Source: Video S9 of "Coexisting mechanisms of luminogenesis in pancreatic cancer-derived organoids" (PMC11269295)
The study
The authors grow branched organoids from primary mouse pancreatic ductal adenocarcinoma cells (Ptf1a-Cre/+; KrasG12D/+) in collagen I gels and film them over days, asking how solid branches become hollow. They sort cavities by their look in transmitted light: "clear" (highly translucent) or "dark" (poorly translucent).

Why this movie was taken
It follows the interior of branches in a region the authors class as having a "dark" lumen, to look at the cells in the middle of the branches and the walls around them. Single panel, one bright-field plane, no fluorescent marker. No drug is mentioned; the exact culture day and whether the cells carry a fluorescent label are not stated. One image every 20 min, 139 frames, printed clock (hh:mm:ss) from 00:00:00 to 46:00:00. The images are drift-corrected, so black borders are empty areas left by the correction and shift during the movie. Scale bar 100 µm.

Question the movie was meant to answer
What happens over time to the material in the centre of the branches, and how does it relate to the surrounding walls?

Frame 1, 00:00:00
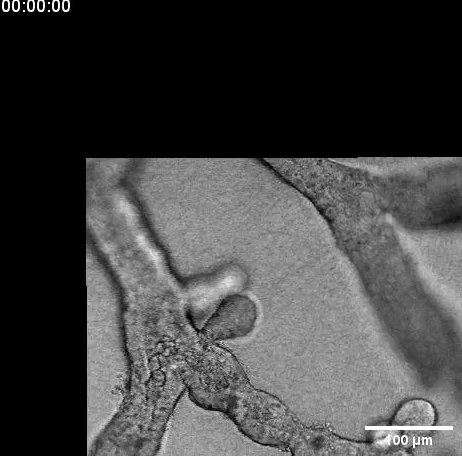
The branches are cords of pancreatic cancer epithelium, tens of micrometres thick, embedded in collagen I. Cells at the rim touch the matrix, and in epithelia generally this contact helps set which side becomes apical, while cells in the core lack it. A cord can hollow when wall cells polarise and pump fluid inward, when core cells die and are cleared, or when they rearrange into the wall. Oncogenic Kras can help unanchored cells survive, as shown in MDCK epithelium [PMC5658677], so a filled core may persist. The movie asks which fate the core takes and whether the wall changes with it.

At the start, the branches are formed and connected, with continuous edges against the gel and short rounded side buds. The edge is not clean everywhere: small granules already lie in the gel beside the fork's outer wall and along the lower arm, probably debris or fragments shed outward earlier. At the fork of the branch in best focus, the core already differs from its surroundings: a string of round, sharply outlined bodies, the clearest about 15–20 µm across, runs along the axis toward the lower branch. Their size and separate outlines suggest rounded cells that have loosened from their neighbours, probably dying or shed, though small vacuoles or fluid pockets could look similar. Finer-grained tissue, presumably the wall, flanks them. I see no wide translucent cavity here, and one still frame cannot show whether these bodies are alive. Other branches lie out of focus, so their interiors cannot be judged.

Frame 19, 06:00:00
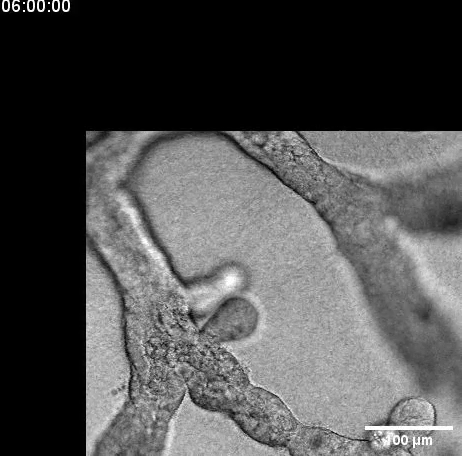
The core of the fork is turning over while the wall around it holds its shape. The loose string of large rounded bodies gives way, from about the second hour, to a crowded mass of smaller, sharply outlined ones, most around 10 µm or less. By 6 h they spread across the middle of the fork and up toward the base of the side buds. Smaller and more numerous bodies would fit core cells breaking up, as apoptotic cells do, or more cells rounding and loosening into the centre. A modest shift in focal plane could add to this, since the neighbouring branch also looks grainier and sharper.

In the swelling of the lower arm, a translucent, crescent-shaped slit about 25 µm long and 8 µm wide appears at 01:20 and closes after about an hour. It was probably a brief cleft between cells or a small fluid pocket, so cells there can part without the gap lasting.

The outer edges and side buds barely move, so the core is changing without measurable swelling of the branch. No translucent space persists, which gives no sign yet of strong fluid pumping; the centre stays packed, and clearance, if any, is not outpacing whatever fills it.

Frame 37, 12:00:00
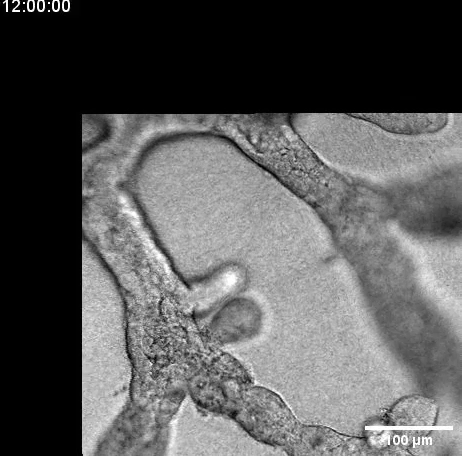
The matrix-facing side of the epithelium becomes active at two places while core loosening spreads to the neighbouring branch. Near the crotch of the fork, a dark granular cluster about 15 µm across bulges from the lower arm's wall into the gel from 07:00–07:20, then shrinks by 12 h to a few fragments outside. This looks like a dying cell pushed out basally, although local blebbing could look the same. Along the neighbouring branch, a thin process emerges from the wall between about 7:40 and 9 h and reaches roughly 10–15 µm into the collagen by 12 h, probably an invading protrusion; it lies slightly out of focus.

In that branch's core, branching dark lines sharpen between about 7 and 9 h, separating units roughly 10–15 µm across, and persist to 12 h. Separate outlines in a once finer-grained core suggest cells losing adhesion and rounding up, though slow focus drift could sharpen these lines.

At the fork, the coarse texture reaches further up the main branch. A bright round body, about 10 µm across, stands out in the lower arm around 9–11 h; by 12 h a broader, dimmer body occupies the same place, so it has changed or shifted in depth rather than clearly been cleared. Both branches keep nearly the same width, and no clear cavity opens, which favours loosening or death over fluid-driven opening, though neither is proven.

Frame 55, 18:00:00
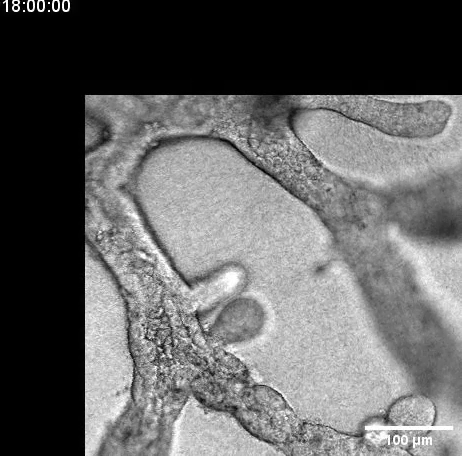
The loosened texture is spreading along the main branch, while the neighbouring branch both changes inside and invades outside. Its thin process lengthens from roughly 10–15 µm to about 25 µm, mostly after 15 h, and heads across the enclosed gel toward the side buds of the fork. Steady growth from one point of the wall fits an invading protrusion; in these organoids, spiky tip cells lead branch extension [PMC9445099].

Above the fork, small, sharply outlined bodies appear between about 16 and 18 h close to the matrix-facing wall, where tissue was finer-grained. At the fork, dark clefts now run more lengthwise between packed bodies, so the core is still rearranging without becoming a clear space.

In the neighbouring branch, the 10–15 µm cobbles stay distinct until about 13–14 h, then give way to finer grains, and small dark specks appear nearer its junction. Fragmenting core cells would explain this, but so would refocusing onto another layer; the cobbles may even have been wall cells seen face-on, which weakens the earlier reading of lost adhesion.

A rounded branch tip in good focus, about 40 µm thick, stays mostly fine-grained, so coarse cores are not universal. Outer walls remain continuous and branch widths nearly constant, giving still no sign of fluid-driven inflation.

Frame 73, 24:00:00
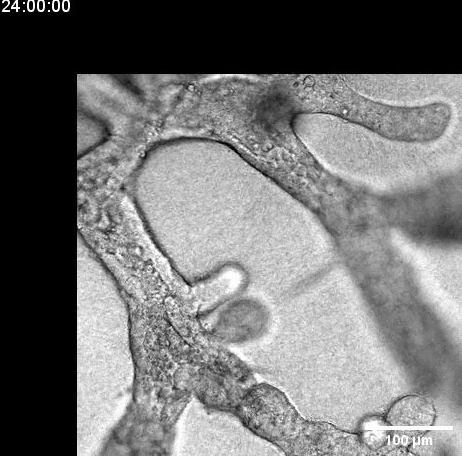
The neighbouring branch again shows whole, cell-sized bodies in its core, and its wall protrusion grows fastest in this interval. Between 19 and 22 h, separate round bodies about 10–15 µm across stand out in the core, then become fewer and less distinct by 24 h. This weakens the earlier idea that its cobbles had fragmented for good: either new cells keep rounding into the core, or different layers are passing through focus. The thin process lengthens from about 25 to 50 µm, so cells at this wall keep advancing through collagen while the core stays filled.

The branch with the rounded tip is now involved too. By 23–24 h, its base contains outlined round bodies, the clearest about 13 µm, while the tip stays fine-grained. Core loosening may therefore begin in the older stalk and lag at the tip, though the tip's age is my guess.

In the main branch, rounded bodies become clearer above the fork, whereas the fork's dark cleft network softens into finer, still crowded material. Cell breakdown or tighter packing could both do this. The walls stay continuous and the branch widths hold, so the core is still filled rather than inflated or cleared.

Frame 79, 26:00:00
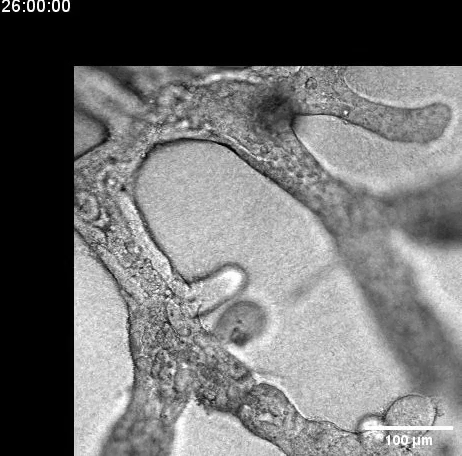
The core is still being reworked locally rather than emptied, and the matrix-facing edge of the lower arm becomes active again. In the crotch of the fork, close to where a cluster bulged out at 7–10 h, the margin turns ragged from about 24:40 and stays so to 26 h, with bright and dark granules just inside it. A damaged cell breaking up at the wall would explain both the place and the texture, though wall cells may be blebbing or extending protrusions into the collagen. The wall is therefore a repeated site of disturbance, though the branches keep their width.

In the swelling of the lower arm, a small translucent patch, roughly 15 µm across, appears by 24:40 and persists. It lies near the site of the brief early slit. It could be a small fluid pocket or a rounded, refractile cell, and it is too small to call a lumen.

In the rounder side bud, dark specks appear by 25:40 and form a clump by 26 h, which would fit one or more condensing, dying cells, although a change in focus could also reveal them. Above the fork, large rounded bodies with ring-like outlines persist, while the branch with the rounded tip stays mostly fine-grained at its end.

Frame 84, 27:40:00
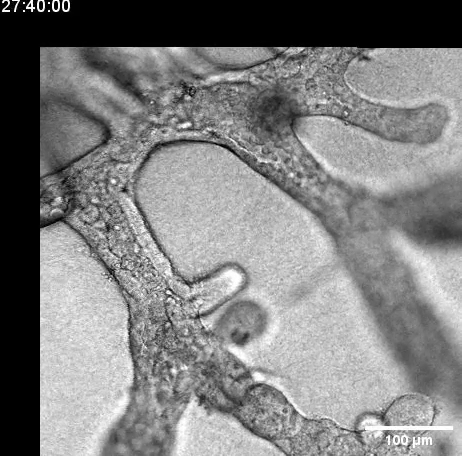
The core keeps rearranging at the scale of single cells, and the small translucent patch in the lower arm has not grown into a lumen. It stays slit-like until about 27:00 and shrinks to a few bright points by 27:40, so this pocket was not a stable, expanding one. A transient cleft or a refractile cell that rounded and then left the focal plane fits better.

Above the fork, the largest ring-like body, about 25 µm across at 26:00, blurs at 27:00, and a ring of about 20 µm stands in nearly the same place by 27:20. The cell or cavity there has probably changed shape or been cut at another depth rather than broken up. Smaller rounded bodies, roughly 10–17 µm, lie beside it, so cells along this stretch remain separate.

The main branch's own wall changes too: from about 27:20, small granules collect along its matrix-facing edge, while the crotch of the fork stays ragged. Wall cells are probably blebbing or shedding fragments outward. A dark granular clump also appears at the upper junction from about 27:00, and the specks in the rounder bud persist, both compatible with local cell death. Branch widths hold.

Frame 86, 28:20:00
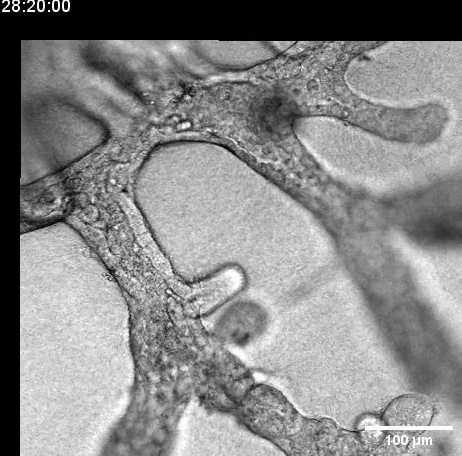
The core keeps shuffling while the wall beside it stays put, so the two compartments behave differently within the same branch. Along one side of the main branch, a smooth, paler strip about 15 µm wide lies between the gel and the granular core. It is about as wide as a single cell layer, and by 28:20 faint crosswise lines suggest borders between wall cells, although edge optics may add to the paleness. Next to it, the fine texture of the core changes more from one frame to the next than the strip does. Not everything there is short-lived: the ring of about 20 µm near the upper end keeps its place, with only a softer outline at 28:20, whereas a second ring closer to the strip becomes harder to follow. Core cells are probably jostling around a few longer-lasting bodies, though small depth shifts also contribute.

The granules on the opposite matrix-facing edge stay where they were, without spreading, which fits debris or blebs held against the collagen better than advancing protrusions. The dark clump at the upper junction persists with a more irregular outline, and the clump in the rounder bud remains too. No cavity opens, and branch width holds.

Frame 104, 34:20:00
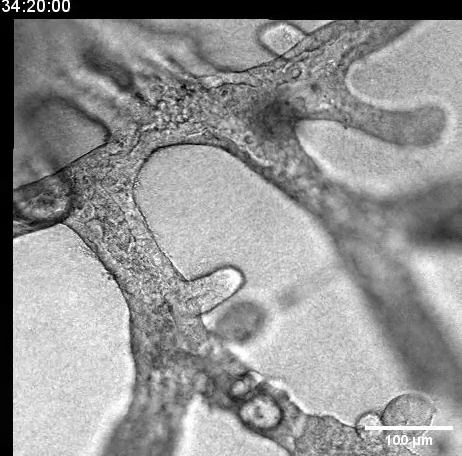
The lower arm is now opening translucent spaces inside its swelling, the strongest sign so far of a cavity forming. Irregular bright patches appear there by about 32:20, enlarge by 33:20, and by 34:20 round up into a space roughly 40 by 30 µm with a thick dark rim and a small dark body inside, next to a smaller ringed space that has become distinct since about 29–30 h. Fluid collecting between cells, with a shed cell or fragment trapped inside, would fit; a large vacuole or a depth shift through an existing cyst could look similar. This same swelling opened and closed small slits earlier, so it may be a weak point where cells part easily.

The upper junction takes another course: its dark clump gives way to a cluster of small refractile bodies, mostly under 10 µm, probably fragmenting or rounded cells. In the main branch the core stays packed, and the pale wall strip becomes less distinct as crosswise lines and grain appear across it, perhaps because the plane has moved within the wall. The neighbouring branch's process now spans about 70 µm of gel. The main branch keeps its width, so opening remains local.

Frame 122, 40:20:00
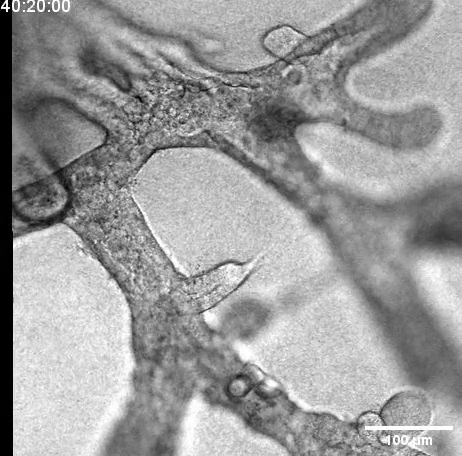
The lower arm's cavity did not last: the space, about 40 by 30 µm, is replaced by granular tissue within a single 20-minute step, by 34:40, while the smaller space beside it stays sharp. A general focus shift is therefore unlikely; the space probably collapsed or drained, although a local movement in depth remains possible. The smaller space persists without clear growth, and another bright patch appears beside it by 40:20.

The outer cells are now the most active. The side bud facing the enclosed gel keeps its rounded end until 36:20, then turns pointed by 37:20 and sends a thin process into the collagen, reaching some 25 µm past the tip by 40:20. A tip cell is probably pulling on fibres and starting to invade. Opposite, the neighbouring branch's older process closes in on the rounder bud until only a narrow gap remains. From about 36:20, the smooth arch of wall around the gel also becomes angular, which may reflect contractile tension between anchor points; granules gather at that corner and the edge is refocusing, so the tension reading is weak.

The main branch's core looks finer-grained but remains filled, so these wall changes occur without hollowing.

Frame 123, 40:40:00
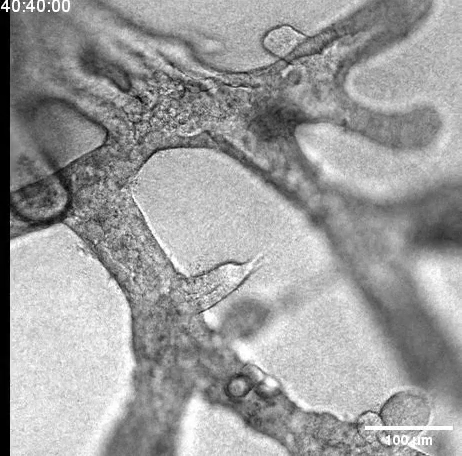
The system barely changes in these 20 minutes, which suggests that the remodelled wall is holding its new shape rather than twitching from frame to frame. The invading side bud keeps its pointed end and thin process in the collagen without clear further advance, and the wall around the enclosed gel stays angular. Sustained tension through cell–collagen contacts would explain this, though force is not measured here.

In the main branch, core cells still shuffle beside a steady wall. A few rounded outlines, about 15 µm across, become easier to follow in its upper stretch, so some whole cells probably remain within the finer-grained material; a slight depth shift could also reveal them. The small pointed bump on the matrix-facing edge opposite the bud is not new: it stays where granules have clung to this edge for hours, so debris or a static bleb fits better than a new protrusion.

The small ringed space in the lower arm persists without growing, and the main branch's core remains filled.

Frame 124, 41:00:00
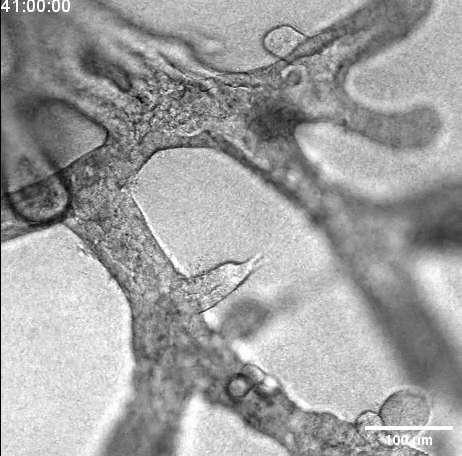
The system again changes little over these 20 minutes, so the contrast between a stable wall and a shuffling core holds. Along the matrix-facing side of the main branch, a strip of wall roughly 10–15 µm wide stays in place, and a thin bright line dividing it from the granular core is slightly easier to follow. This could be a narrow cleft where loosened core cells meet a still-cohesive wall layer, but refraction at a cell border would look the same, and it is far from a lumen. Beside it, fine core grains rearrange while a rounded outline of about 15–20 µm persists in the upper stretch, so at least one cell-sized body probably remains whole.

The small bump on the edge opposite the bud stays unchanged, as expected of attached debris or a static bleb rather than an advancing protrusion. The invading bud keeps its process without advancing, and the small ringed space in the lower arm neither grows nor collapses.

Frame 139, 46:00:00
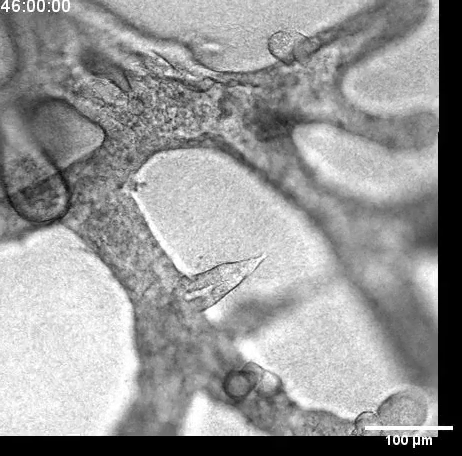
Two branches now appear to meet across the gel, while the side bud that seemed to be invading stops advancing and consolidates. The neighbouring branch's process and the rounder bud merge into one continuous band by about 43:20, closing a gap of roughly 90 µm that the process began to cross at about 8 h. This may be a cellular bridge, but both lie out of focus, so overlap at different depths is not excluded.

The pointed bud's frayed process draws together into one sharp point by about 44:20–45:20, with straighter flanks, while the tip stays almost where it was. A pulling tip anchored in collagen would fit, but five hours without progress weakens my reading of invasion. Bright lengthwise slits are clear near the bud's base from about 43:20, perhaps clefts between aligned cells.

At the angular corner of the wall, a dark granular clump appears on the gel side by 42:00 and persists, probably fragments shed by a damaged or extruded cell. In the lower arm, the ringed space darkens inside and widens from about 25 to 30 µm, and its neighbour becomes rounder, without joining it; slow swelling or defocus could explain this.

The main branch's core ends finer-grained and indistinct, partly through defocus, yet still filled. Over 46 h its contents reorganised, probably with some cell death, but no lasting, continuous lumen became visible there, and the wall changed shape without evident inflation.

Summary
These branches are cords of pancreatic cancer epithelium in which a matrix-facing wall surrounds a crowded core. A core can hollow by secretion, by death and clearance, or by rearrangement into the wall. Here its contents reorganised while the main branch kept its width, about 60 µm. At 0 h a string of rounded bodies, 15–20 µm across, ran through the fork; by 6 h smaller bodies, mostly 10 µm or less, crowded it. Coarse texture then reached up the main branch by 16–18 h, and separate bodies showed in neighbouring branches. Loosening and partial cell death are likely, but focus drift contributes.

The wall was active too. Granules lay outside it from the start, a cell-sized cluster bulged into the gel near the crotch from about 07:00, and the margin turned ragged there again from 24:40. A process left the neighbouring branch at about 8 h and met the rounder bud, at least in projection, by 43:20. In the lower arm, slits opened briefly at 1–2 h and 24–27 h, and a space of about 40 by 30 µm formed by 34:20 and was gone by 34:40, while a ringed space nearby persisted. After 36:20 a side bud sharpened and the wall became angular; by 46 h the arch looks rounder again, so any extra tension was probably not sustained.

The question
The movie answers partly. The central material loosens into rounded bodies, reshuffles and becomes finer-grained, while the wall stays largely continuous (0, 6, 18 and 27:40). Core texture changes more between frames than the wall does, at 27–29 h and again at 40–41 h. The centre of the main branch also darkens relative to the gel, mostly in the first 18 h, but light summed across the full branch width does not fall, so refocusing may contribute. This fits a core of poorly attached, partly dying cells enclosed by a more cohesive epithelium, and would explain a "dark" lumen: debris and packed cells scatter light. The study's caspase-3 reporter work, as described with its videos, links core darkening to deaths in place. No lasting, continuous clear lumen became visible in the main branch, and nothing shows fluid inflating it. The pale strip at 28:20 suggests a separate wall layer beside the core. Bright field cannot show whether core cells are dead, whether the wall is polarised, or whether cells pass between compartments, and late defocus limits the ending.

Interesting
1. A thin process crosses the gel from the neighbouring branch at roughly 3 µm per hour between 15 and 28 h and reaches the rounder bud (8–43:20), while another bud turns pointed (36:20–46:00). Branches may keep invading, and even join, while their cores fill with debris, although branch tips in this organoid system usually round up before lumens form [PMC9445099]. The growth is clear; the cell type and the junction are uncertain, because both lie out of focus. Image z-stacks with labelled membranes and collagen reflectance, and inhibit ROCK or MMPs.

2. Near the crotch, a cluster about 15 µm across pushes out of the wall and shrinks to fragments in the gel (07:00–12:00). It may be a dying cell eliminated basally rather than into the core; confidence is moderate. Test with a caspase reporter and labelled nuclei, scoring the side on which each dying cell leaves.

3. The lower arm's space vanishes in one 20-minute step (34:20–34:40) while its neighbour stays sharp, at a site where small slits had opened and closed before. Leakage or collapse could mean tight junctions are too weak to hold fluid; confidence is low to moderate, because one plane can lose a moving cavity. In related organoids, microlumens swell and fuse instead [PMC9445099]. Test with faster 3D imaging, ZO-1 labelling and a dextran tracer.

